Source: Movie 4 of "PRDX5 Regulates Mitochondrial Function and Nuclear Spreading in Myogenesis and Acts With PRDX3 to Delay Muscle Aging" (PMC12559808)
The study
The authors isolate primary myoblasts from normal mice and from mice lacking the mitochondrial antioxidant enzymes PRDX5, or PRDX3 and PRDX5, let them differentiate into myotubes in culture, and examine mitochondria and nuclei.

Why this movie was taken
It accompanies measurements of mitochondrial function. Developing myotubes at 24 h of differentiation were filmed live, in a short continuous recording, by confocal microscopy in Airyscan mode. Columns, left to right: WT; Prdx5-/-; Prdx3-/-;Prdx5-/-, all carrying mt-GFP. Rows: top, all channels merged; middle, ATP and nuclei; bottom, mitochondria and nuclei. Green is GFP in the mitochondrial matrix; red is ATP-Red dye, reporting mitochondrial ATP; blue is Hoechst (nuclei). In the merge, red and green overlap appears yellow. Scale bars 2 µm. Small red per-channel time stamps are printed in the panels but are hard to read; the frame interval and total duration are not stated.

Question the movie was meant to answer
How do the mitochondrial ATP signal and the shape of mitochondria compare between the three genotypes?

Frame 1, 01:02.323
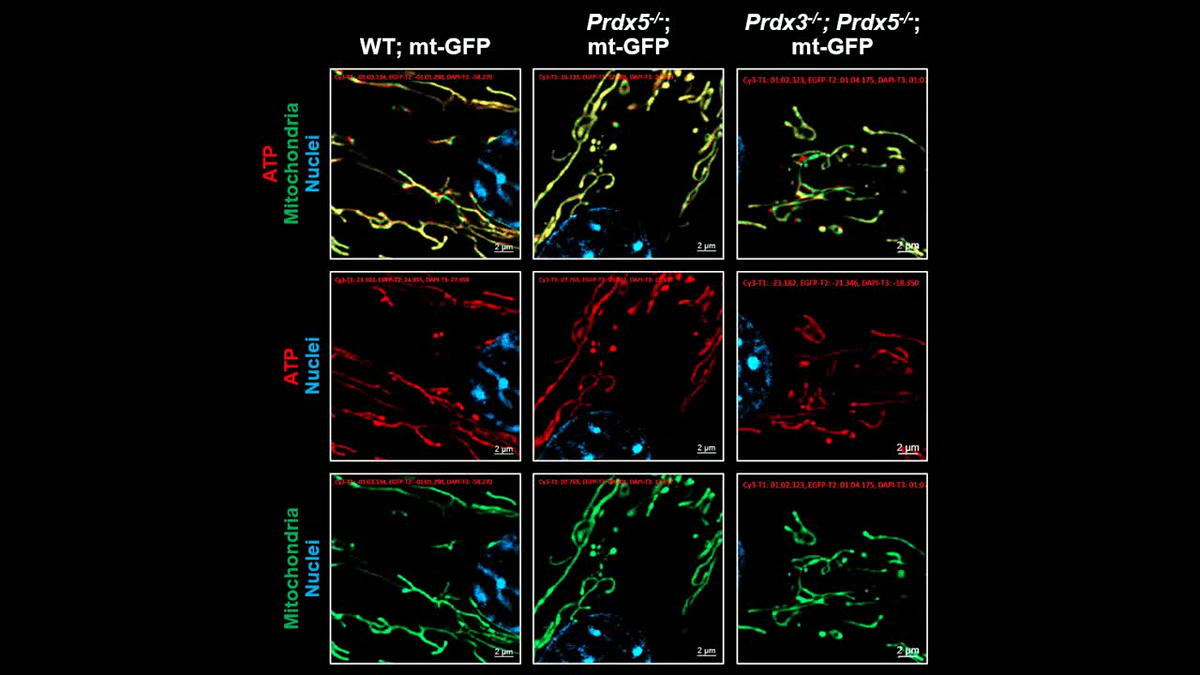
Developing myotubes depend on mitochondria, which form tubules that constantly fuse, divide and travel along the cytoskeleton while making ATP at the inner membrane. Respiration also yields hydrogen peroxide; PRDX3, in mitochondria, and PRDX5, only partly mitochondrial, remove it (PMC7070531). The experiment asks whether losing one or both enzymes alters mitochondrial shape and ATP, with matrix GFP outlining the organelles and ATP-Red reporting their ATP.

The WT myotube holds long, sparsely branched mitochondria running roughly parallel past the nucleus, as expected in an elongating muscle cell. The Prdx5-/- cell keeps long tubules, but some curl into loops and small spheres lie between them, suggesting fragmentation or swelling. In the double knockout, mitochondria are mostly shorter, curled or ring-like, with a few longer strands remaining. This would fit oxidative stress favouring fission, but no division is visible yet, and one small field per genotype could mislead.

ATP-Red labels mitochondria in all three genotypes, so none has lost its ATP signal outright; it looks dimmest and patchiest in the double knockout. Channels are captured about two seconds apart, so separated ATP and GFP edges probably reflect moving mitochondria. The ATP panels of both WT and the double knockout carry stamps about 86 s away from their GFP panels, so their shapes cannot be compared between rows here.

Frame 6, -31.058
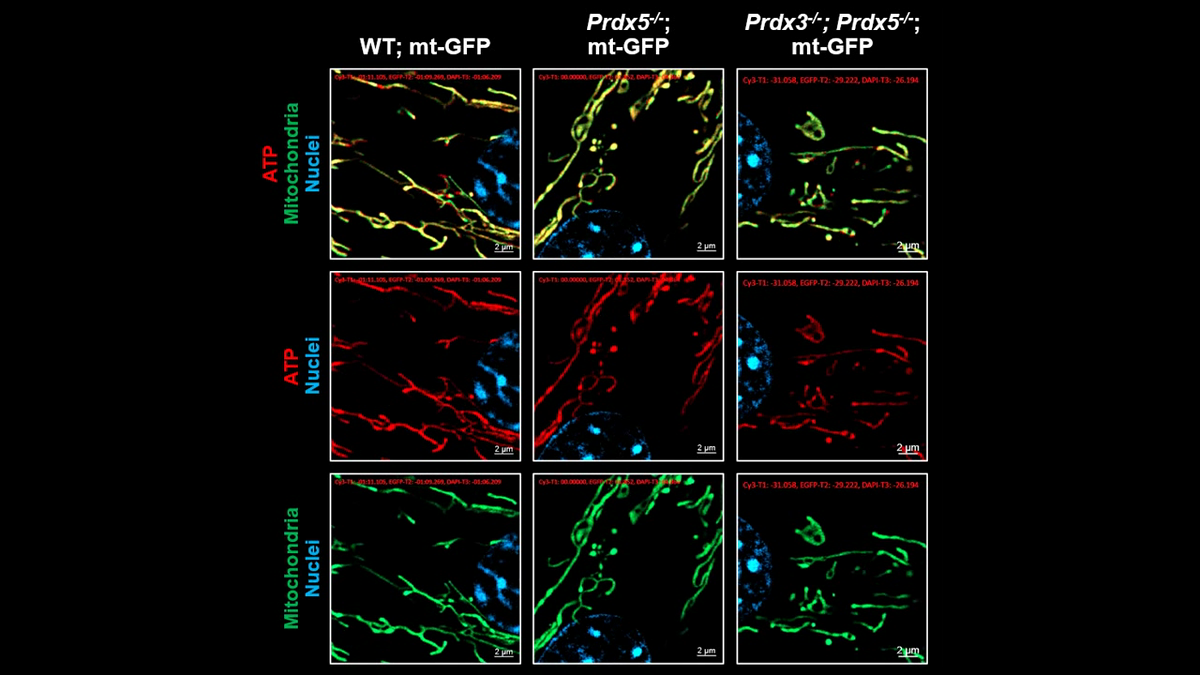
The mitochondria keep remodelling within tens of seconds, but this interval has to be read in reverse: the stamps jump back about 93 s in the double knockout and about 8 s in the WT merge, to the start of each recording. Forward in time, the double-knockout cell starts with fairly straight rods, a compact loop and, near the nucleus, a small triangle of tubule among beads, then rearranges into curled, branching shapes. Its nucleus retreats nearly 3 µm, while the loop and its neighbours shift only about 0.5 to 1.5 µm the same way, so shared drift explains part of the nuclear displacement and movement of the nucleus relative to the mitochondria the rest. Transport and bending could explain the mitochondrial changes; the time gap hides any fission or fusion. Prdx5-/- loops and spheres persist, but over too short a gap to compare mobility.

All rows now match in time, and ATP-Red follows the GFP outlines in every genotype, still dimmest in the double knockout. WT ATP-Red was about a tenth dimmer 94 s later, so bleaching or focus may slightly affect comparisons.

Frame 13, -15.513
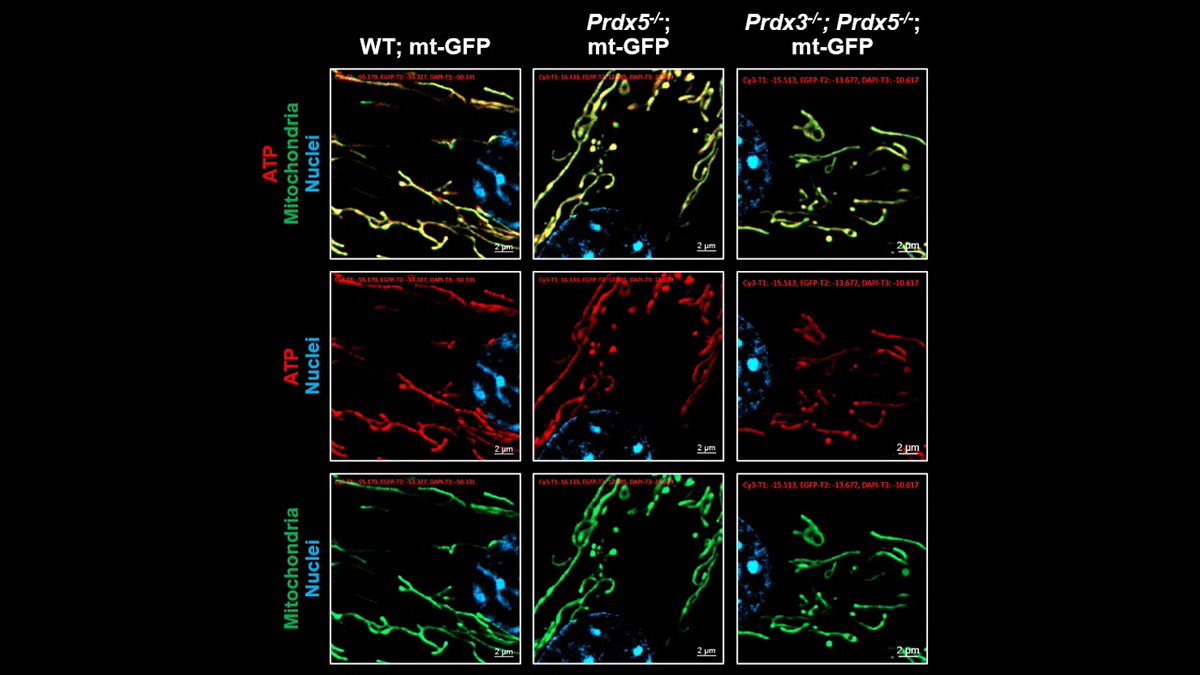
The WT mitochondria are being hauled and bent within a matched forward interval of about 16 s. A short mitochondrion travels roughly 4 to 5 µm away from the nucleus, its later-captured GFP lying about 1.5 µm ahead of its ATP-Red, as expected for cargo on a microtubule motor at a little under 1 µm/s; thin side branches near the nucleus withdraw or leave focus while the long tubules stay put.

In the Prdx5-/- cell, no such long run is seen. The closed coil beside the nucleus opens, freeing one arm, whereas the spheres barely move, perhaps because they are detached from motors or tethered. In the double knockout, the triangle of tubule near the nucleus loses its closed outline and opens into bent pieces, while the J-shaped rod and the compact loop with its two stalks largely hold. The thin central tubule, at first dimly bridged to its neighbours, now stops short of them by a little under 1 µm. Opening of a curled tubule supports bending as one source of these shapes, alongside possible fission; breaks cannot be told from tubules leaving the optical section.

ATP-Red still follows the matrix GFP, with no sudden loss, and remains dimmest in the double knockout, so the remodelling brings no obvious energetic collapse.

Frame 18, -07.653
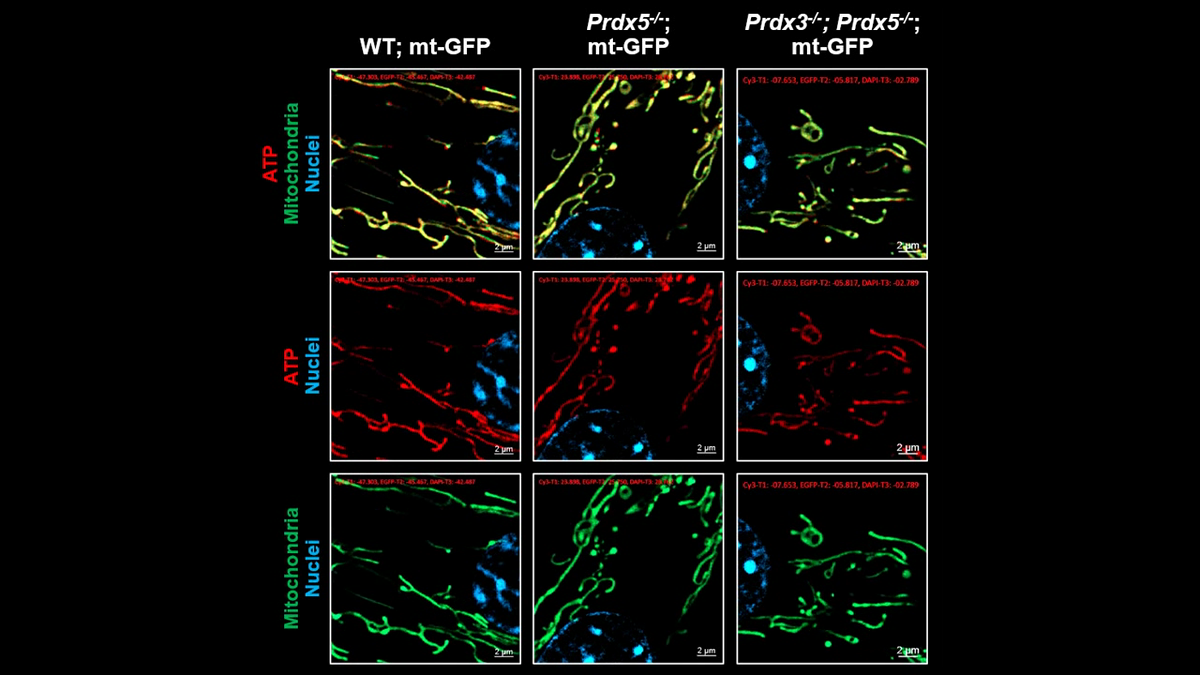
The double-knockout mitochondria now make a candidate contact between organelles over a matched interval of about 8 s. The thin central tubule and the short curved neighbours beyond it close a gap of under 1 µm, as faint matrix GFP appears between the two ends, while ATP-Red, captured about two seconds earlier, is still almost absent there. Motor-driven extension could bring the membranes together for fusion, but an overlap in the optical section would look the same, and matrix mixing is not shown. The nearby compact loop rounds into a ring with two projecting stalks, again pointing to bending.

In WT, the short mitochondrion near the nucleus loses its visible thin link toward the nuclear side, through separation or leaving focus. Its remaining body thins in both signals to a slender arm ending in a bright bead, while long tubules hold position. Prdx5-/- tubules change little; its small spheres shift slightly around a steadier larger one, so my earlier suggestion of tethering cannot apply equally to all.

ATP-Red persists in all genotypes, dimmest in the double knockout.

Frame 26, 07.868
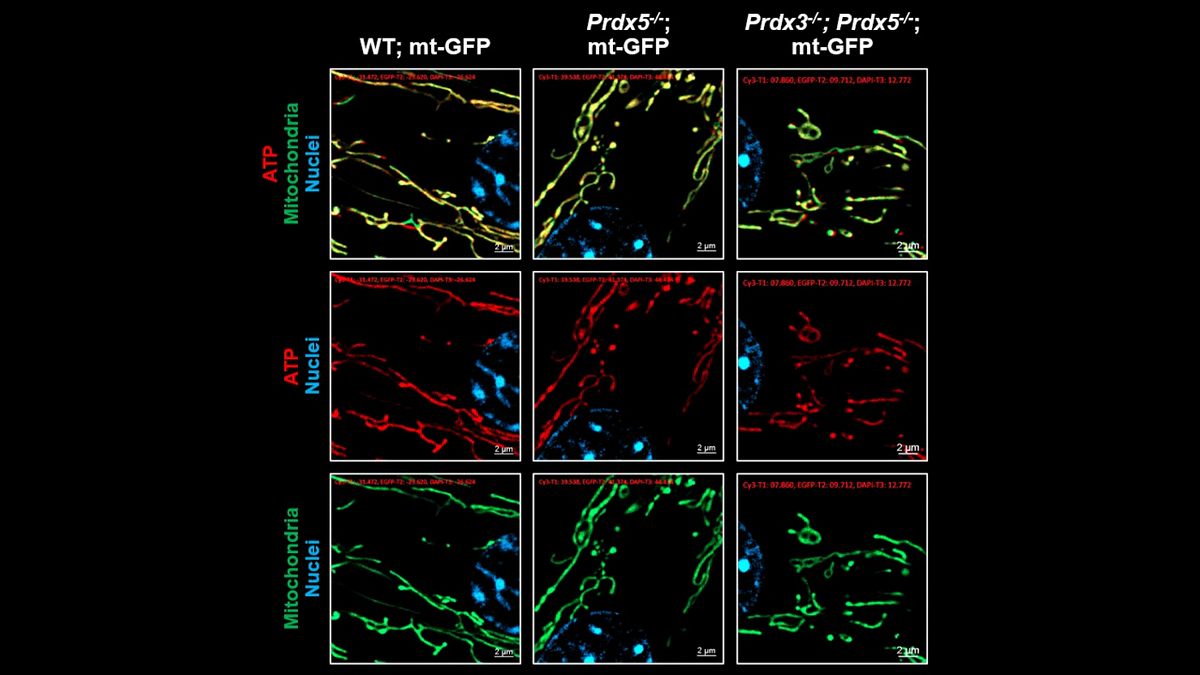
A short WT mitochondrion comes apart during this matched interval of about 16 s, the first good candidate for fission. The slender arm and bright bead beside the nucleus, joined in the previous image, now lie about 2 µm apart with nothing between them in either ATP-Red or GFP. A thin bridge leaving focus could mimic this, and no constriction was caught. Farther from the nucleus, a tubule several micrometres long becomes distinct and approaches the forked end of the central mitochondrion, though it may partly have risen into focus. Below it, matrix GFP forms a pointed peak while ATP-Red, captured about two seconds earlier, marks a flatter course, so that tubule was probably tugged sideways by a motor within that gap.

In the double knockout, the fragment cluster draws into a knot, and a bulb-ended tubule loses its tail, leaving a bead beside a small sphere that has itself moved. This could be fission, retraction or exit from the section. The GFP bridge along the central tubule persists, favouring lasting contact, still not proven fusion.

Prdx5-/- spheres shuffle while its long tubules stay put. ATP-Red persists in every genotype, still weakest in the double knockout.

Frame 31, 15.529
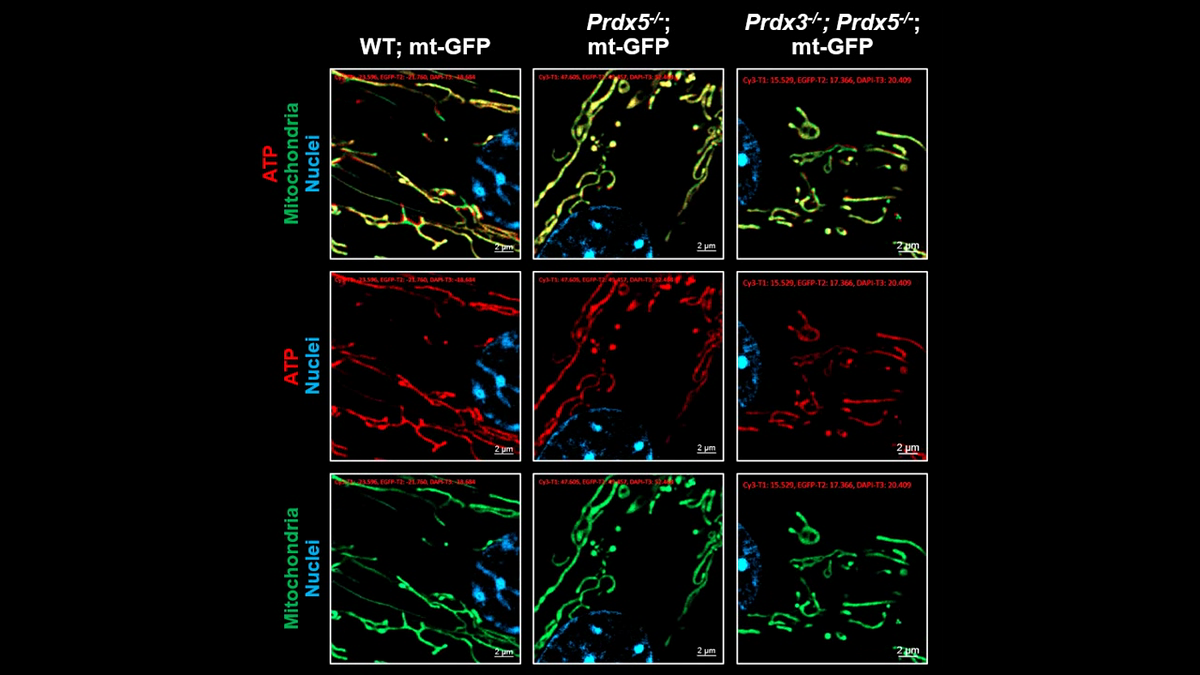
The mitochondria are making contacts that do not all last over this matched interval of about 8 s. In WT, the tubule approaching the forked end of the central mitochondrion fades along its last stretch through retraction or loss of focus, leaving it 1 to 2 µm short, so the possible end-to-end fusion is not supported. The sideways peak persists: ATP-Red now also marks a thin upright prong there, as expected if a motor or tether holds a drawn-out branch. Beside the nucleus, the arched tubules shift between ATP-Red and GFP capture, showing movement within about two seconds. The two pieces of the short mitochondrion stay apart.

In the double knockout, the GFP bridge along the central tubule is interrupted again, weakening my reading of lasting contact; brief touching, or overlap in the optical section, now seems likelier. The nearby knot loosens into an open ring, so this curled form is probably reversible bending rather than fixed damage.

Prdx5-/- long tubules and loops largely hold position while its spheres jostle. ATP-Red shows no sudden loss in any genotype and remains weakest in the double knockout.

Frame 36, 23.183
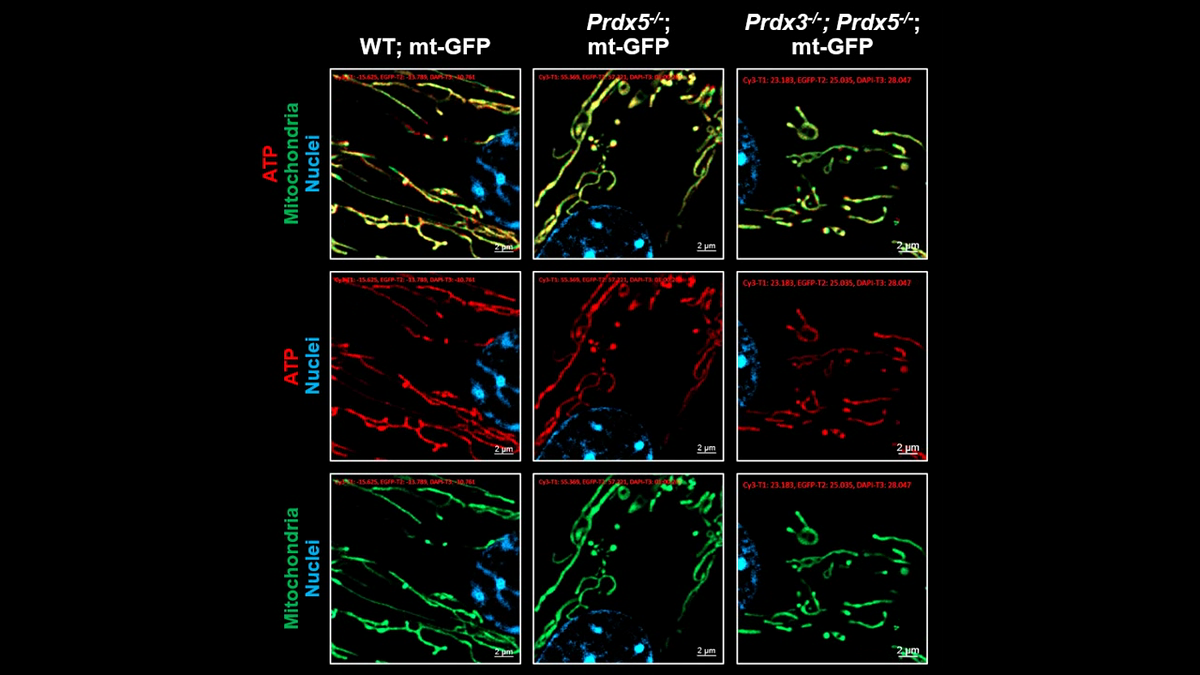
WT mitochondria keep probing and recoiling within this matched interval of about 8 s, which suggests that pulling forces come and go along each tubule. The drawn-out peak largely flattens to a small prong, so my motor-or-tether hold was temporary; release and elastic recoil would explain it. The central mitochondrion now sends a tip about 2 µm beyond its bulb, away from the nucleus, and matrix GFP leads the earlier-captured ATP-Red, as expected during extension. Above it, a tubule several micrometres long brightens where only a faint thread lay before, and it reaches about 3 µm closer to the nucleus. Its earlier-captured ATP-Red extends past the GFP tip, so it may already be drawing back, though entry into the optical section could explain part of its appearance.

In the double knockout, the straight rod near the curved mitochondria kinks and thins, possibly bending before a break, but separation is not shown. The central tubule remains separated from its neighbours by a gap of about half a micrometre. Neighbouring spheres draw closer.

Prdx5-/- coils hold while spheres shuffle. ATP-Red remains weakest in the double knockout, without sudden loss.

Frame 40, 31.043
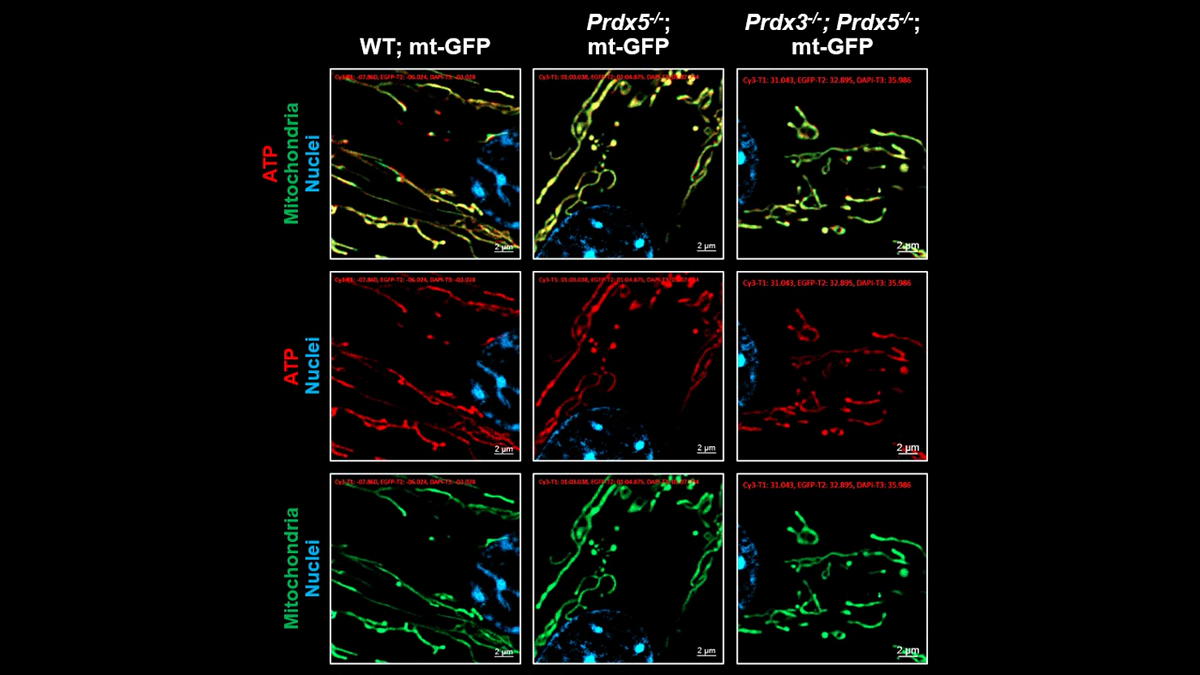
WT tubules are being pulled out and recoiling within seconds, over another matched interval of about 8 s. The thin tubule that had just brightened draws back roughly 2 µm into a thicker, curved process with a bright tip. Recoil would explain that better than a simple exit from the optical section. Below it, the short rod is reduced to scattered spots, some displaced between ATP-Red and GFP capture, so moving fragments or focus loss fit better than proven fission. The central mitochondrion's bulb is now nearly continuous with tubules on the side away from the nucleus in both signals. This is renewed contact, though earlier gaps reopened.

In the double knockout, the kinked rod shortens from about 5 to under 4 µm, with separate beads beside it. This strengthens the case for a break, but no constriction is seen completing. The open ring closes into a triangle with an upright prong, probably under local pulling, and the central tubule's GFP is again dimly continuous with its neighbours, a renewed contact or overlap.

Prdx5-/- loops hold while spheres shift slightly. ATP-Red remains weakest in the double knockout, without sudden loss.

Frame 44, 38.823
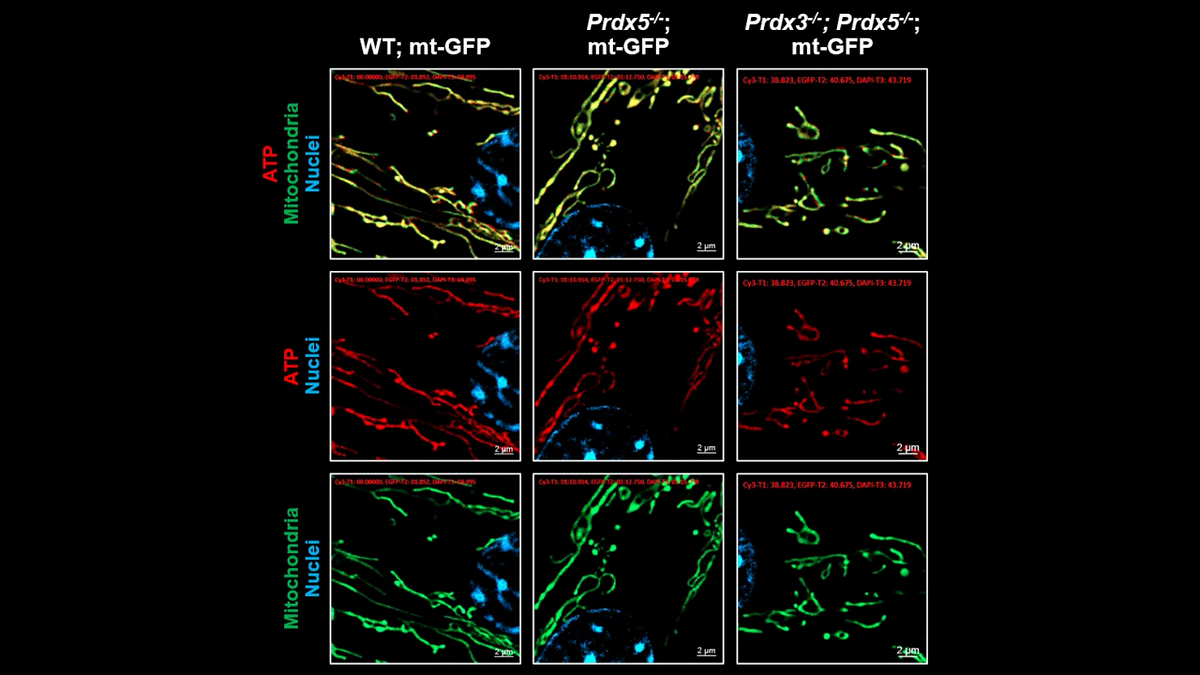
The WT central mitochondrion appears to break near the nucleus within this matched interval of about 8 s, the strongest candidate for fission so far. Its nuclear-side end, continuous in both signals in the previous image, is now two separate hooks with a dark gap between them in both ATP-Red and GFP. Both pieces stay bright and sharp, so loss of focus is a poor explanation, although no constriction was caught. Their curling would fit release of tension as the tubule parted. At its other end, the same mitochondrion loses its renewed link and ends in a free tip. The scattered spots reduce to a close pair plus a faint curl; ATP-Red and GFP nearly coincide in the pair, suggesting that it has paused.

In the double knockout, the central tubule separates from its neighbours, and its freed end hooks sideways. Because that end also changes shape, retraction after detachment or division is likelier than focus loss alone. The triangle keeps its closed outline while one side shifts between ATP-Red and GFP capture.

Prdx5-/- loops and spheres largely hold. ATP-Red remains weakest in the double knockout, with no sudden loss on separation.

